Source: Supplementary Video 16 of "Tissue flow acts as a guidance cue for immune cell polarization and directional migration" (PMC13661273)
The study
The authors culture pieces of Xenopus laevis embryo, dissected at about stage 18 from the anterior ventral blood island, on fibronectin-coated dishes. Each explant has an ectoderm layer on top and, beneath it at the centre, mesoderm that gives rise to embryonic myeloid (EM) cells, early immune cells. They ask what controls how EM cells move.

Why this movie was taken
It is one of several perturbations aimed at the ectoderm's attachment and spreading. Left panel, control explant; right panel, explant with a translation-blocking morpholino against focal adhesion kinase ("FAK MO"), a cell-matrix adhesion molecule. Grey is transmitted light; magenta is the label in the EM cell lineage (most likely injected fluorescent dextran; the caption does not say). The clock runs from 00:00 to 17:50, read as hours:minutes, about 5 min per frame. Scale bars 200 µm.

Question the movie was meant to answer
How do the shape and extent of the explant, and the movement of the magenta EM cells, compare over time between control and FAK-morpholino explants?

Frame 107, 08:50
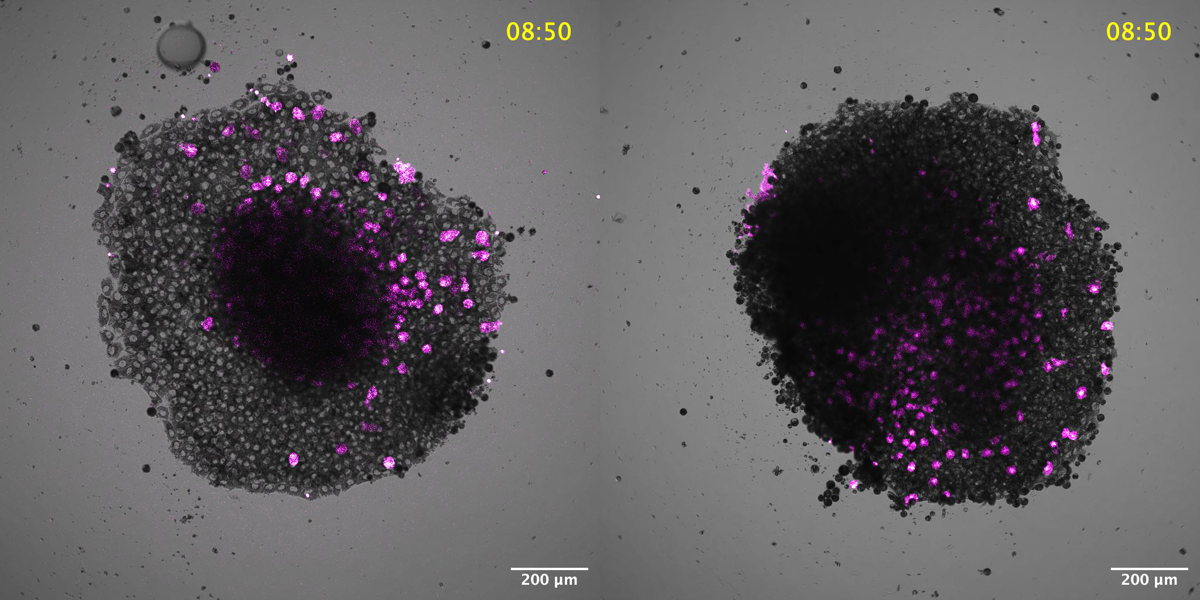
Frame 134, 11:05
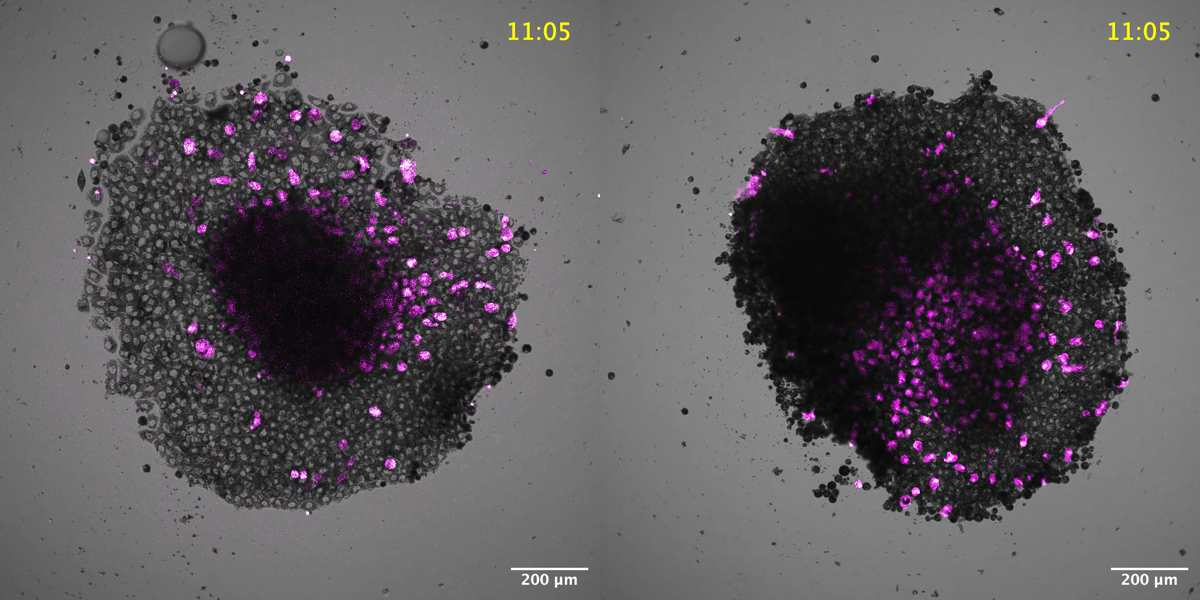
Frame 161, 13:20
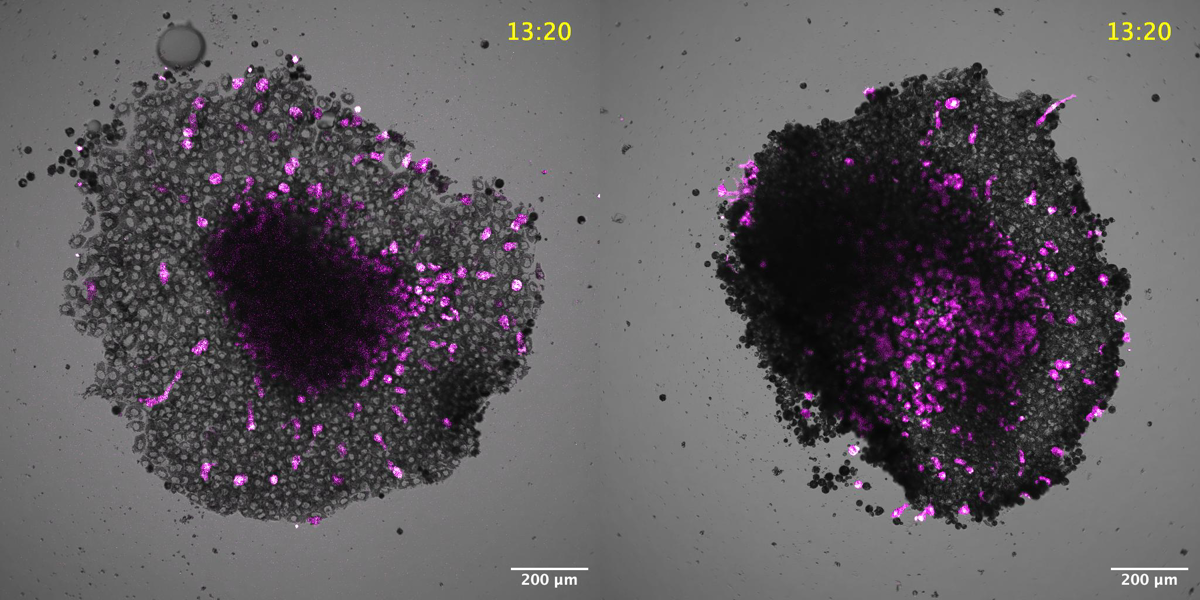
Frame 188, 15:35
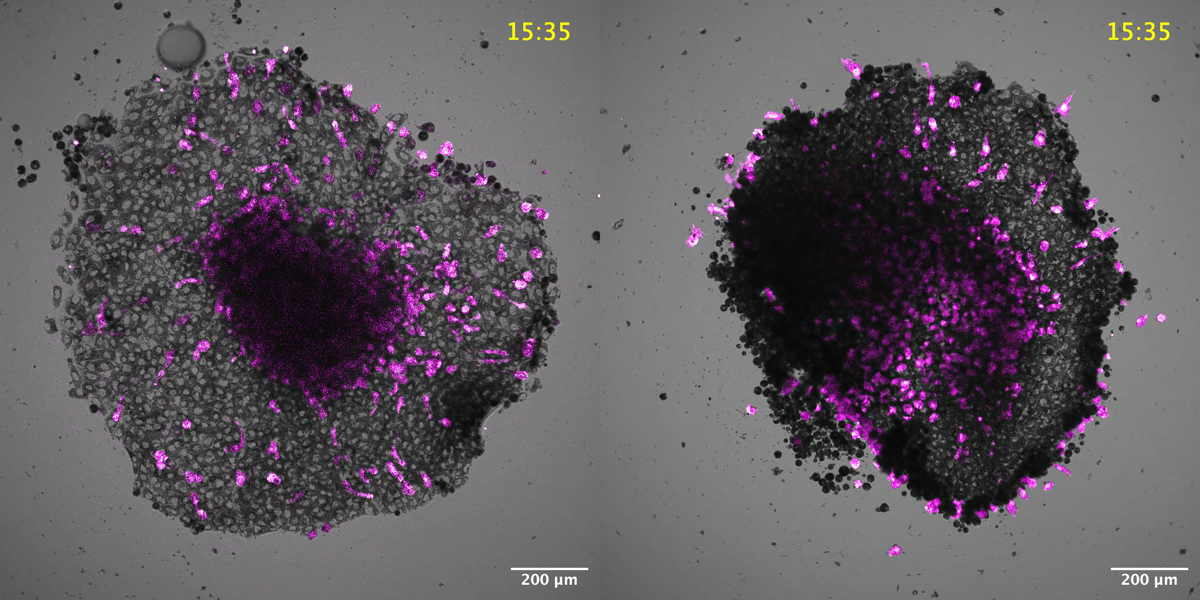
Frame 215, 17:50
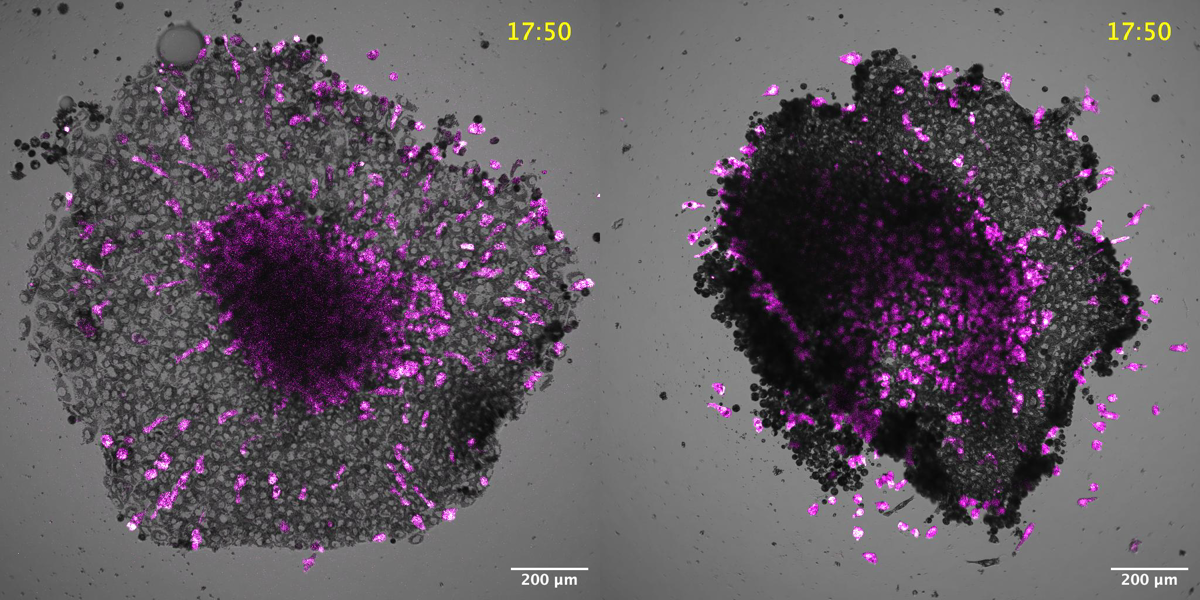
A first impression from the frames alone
Crowded EM cells pile up at a sharp border and leave adjacent thin territory nearly empty. Seen: from about 14:45 the crowded population ends in a fairly sharp, bright arc. The translucent strip next to it stays sparsely occupied, although labelled cells sit beyond it on the margin and dish. Another thin region of the same explant contains elongated cells. Inference: thin ectoderm alone is not sufficient for occupation. The border could be a physical step, a change in matrix or overlying ectoderm, repulsion, or a depletion zone left by cells that crossed quickly. This qualifies the idea that dispersal is set simply by available territory.

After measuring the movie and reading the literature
Thin strip empties briefly; its edge is crossable
In one explant lacking a cell-adhesion protein, early immune cells crowd at the edge of the thick central tissue, and the thin strip beside it is nearly empty for only about an hour, after which cells cross that edge again, so it is not a wall and chance gaps in arrival may be enough to explain it.

Three limits come first. No paper figure could be opened. There is one explant in one optical plane without matrix staining. The test of whether entry into the strip was interrupted did not reach a clear result.

In the FAK-morpholino explant, early myeloid cells do crowd up to a sharp edge next to a clear thin strip, with labelled cells on the margin and dish beyond. The edge coincides with the edge of the thick central mass. A crowd at the core is the usual arrangement: it is present in this movie's control and in 2 of 2 usable companion movies, and the paper says the precursor mesoderm moves little and stays central.

The strip is not empty to the end. Its core held 7-8 bright cells per frame before frame 150, about one in frames 178-190, and more than six at the end. The near-emptiness lasts about one hour of the three reported. In the control, 18% of overlapping strip-shaped windows were as empty over the same frames, so the low count is not exceptional.

The edge can be crossed. A retuned tracker that recovers both crossings followed by eye finds 11-12 entries and 1 return over the lower border: 4 in frames 110-150, 2-3 in 150-187 and 5 in 187-216. Cells already inside moved outward (mean +25 µm/h, 11 tracks, frames 165-178) and gathered at the rim. The strip therefore cleared while few cells entered, then refilled. These counts are too small to show that supply truly fell. The first reader's own option, a depletion zone, fits best; an impassable step does not.

I earlier favoured loss of outward ectoderm flow as the reason for low supply. The strip's flow did reverse at about frame 150, and a first tracker gave a correlation with entry. But that tracker missed crossings, the corrected entries were most frequent while flow was still slightly inward, and sector tests in six panels gave at most weak links. The cause is untested. A leaky step, repulsion between cells, or chance all remain open.

The nearest opened outside case is Drosophila macrophages, which gather in a half arc at the germband edge before entering. What is left as new is small: one strip emptying and refilling. That thin ectoderm does not guarantee occupation is fair for this explant, but it does not correct the paper, whose argument in the passages read rests on flow rather than territory.

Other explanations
Ordinary patchiness alone: strip-shaped windows in the control thin zone (1,330, heavily overlapping) were as empty in 18% of placements; not excluded, and overlaps with the best reading. Impassable barrier: contradicted by 11-12 tracked entries, 5 of them after frame 187; under 3%. Leaky barrier (step, matrix or ectoderm change slowing entry): about 15%, untested; only 11-12 entries in about 9 h from a crowd of 9-10 per 10^4 µm² is compatible with it, and no control border rate was measured. Repulsion between EM cells: untested; turning at the border not measured. Gate by local ectoderm flow: for, Spearman 0.56 over 36 autocorrelated band-windows; against, that tracker missed crossings, the corrected counts do not follow flow, and six-panel sector correlations are weak: rho -0.04 (FAK) to 0.26, p=0.04 at best (ctrl16), uncorrected. Hidden cells: unlikely because the strip is clear and cells there were visible before and after; not excluded in one plane.

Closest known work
PMC13661273 (opened, passages): same system, central source and effect of retraction; differs in not mentioning a pile-up or emptied strip in passages read. PMC8735623 (opened, passages): Drosophila macrophages align in a half arc at the germband ectoderm edge before entering, and accumulate in front of it when Dfos is blocked; same picture of immune cells gathering at a tissue edge, but a genetically tested entry barrier in vivo, with no emptied strip. This is the nearest opened outside case. PMC4398973 (abstract only): contact inhibition disperses hemocytes; untested here. PMC4996649 (abstract only): Eph/ephrin exclusion of immunocytes; untested here. Left as new: only the brief emptying and refilling of one strip in one FAK-morpholino explant.

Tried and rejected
My earlier claim that few cells entered because ectoderm outflow stopped is withdrawn as the favoured cause: the retuned count is 4 (110-150), 2-3 (150-187), 5 (187-216), too few to show a drop, with most entries late under slight inward median flow. The a check result '0 net crossings in 15 inward-flow windows' is rejected: that tracker missed real crossings. Permanent emptiness: rejected. Impassable border: rejected. Flow predicts occupancy across six panels: not shown. Strip emptier than any control region: rejected, 18% as empty. Whole-strip counts do not show the emptying clearly (1.4 at lowest against 2.2), because they include rim cells and faint spots; the eroded mask with a brightness cut does.

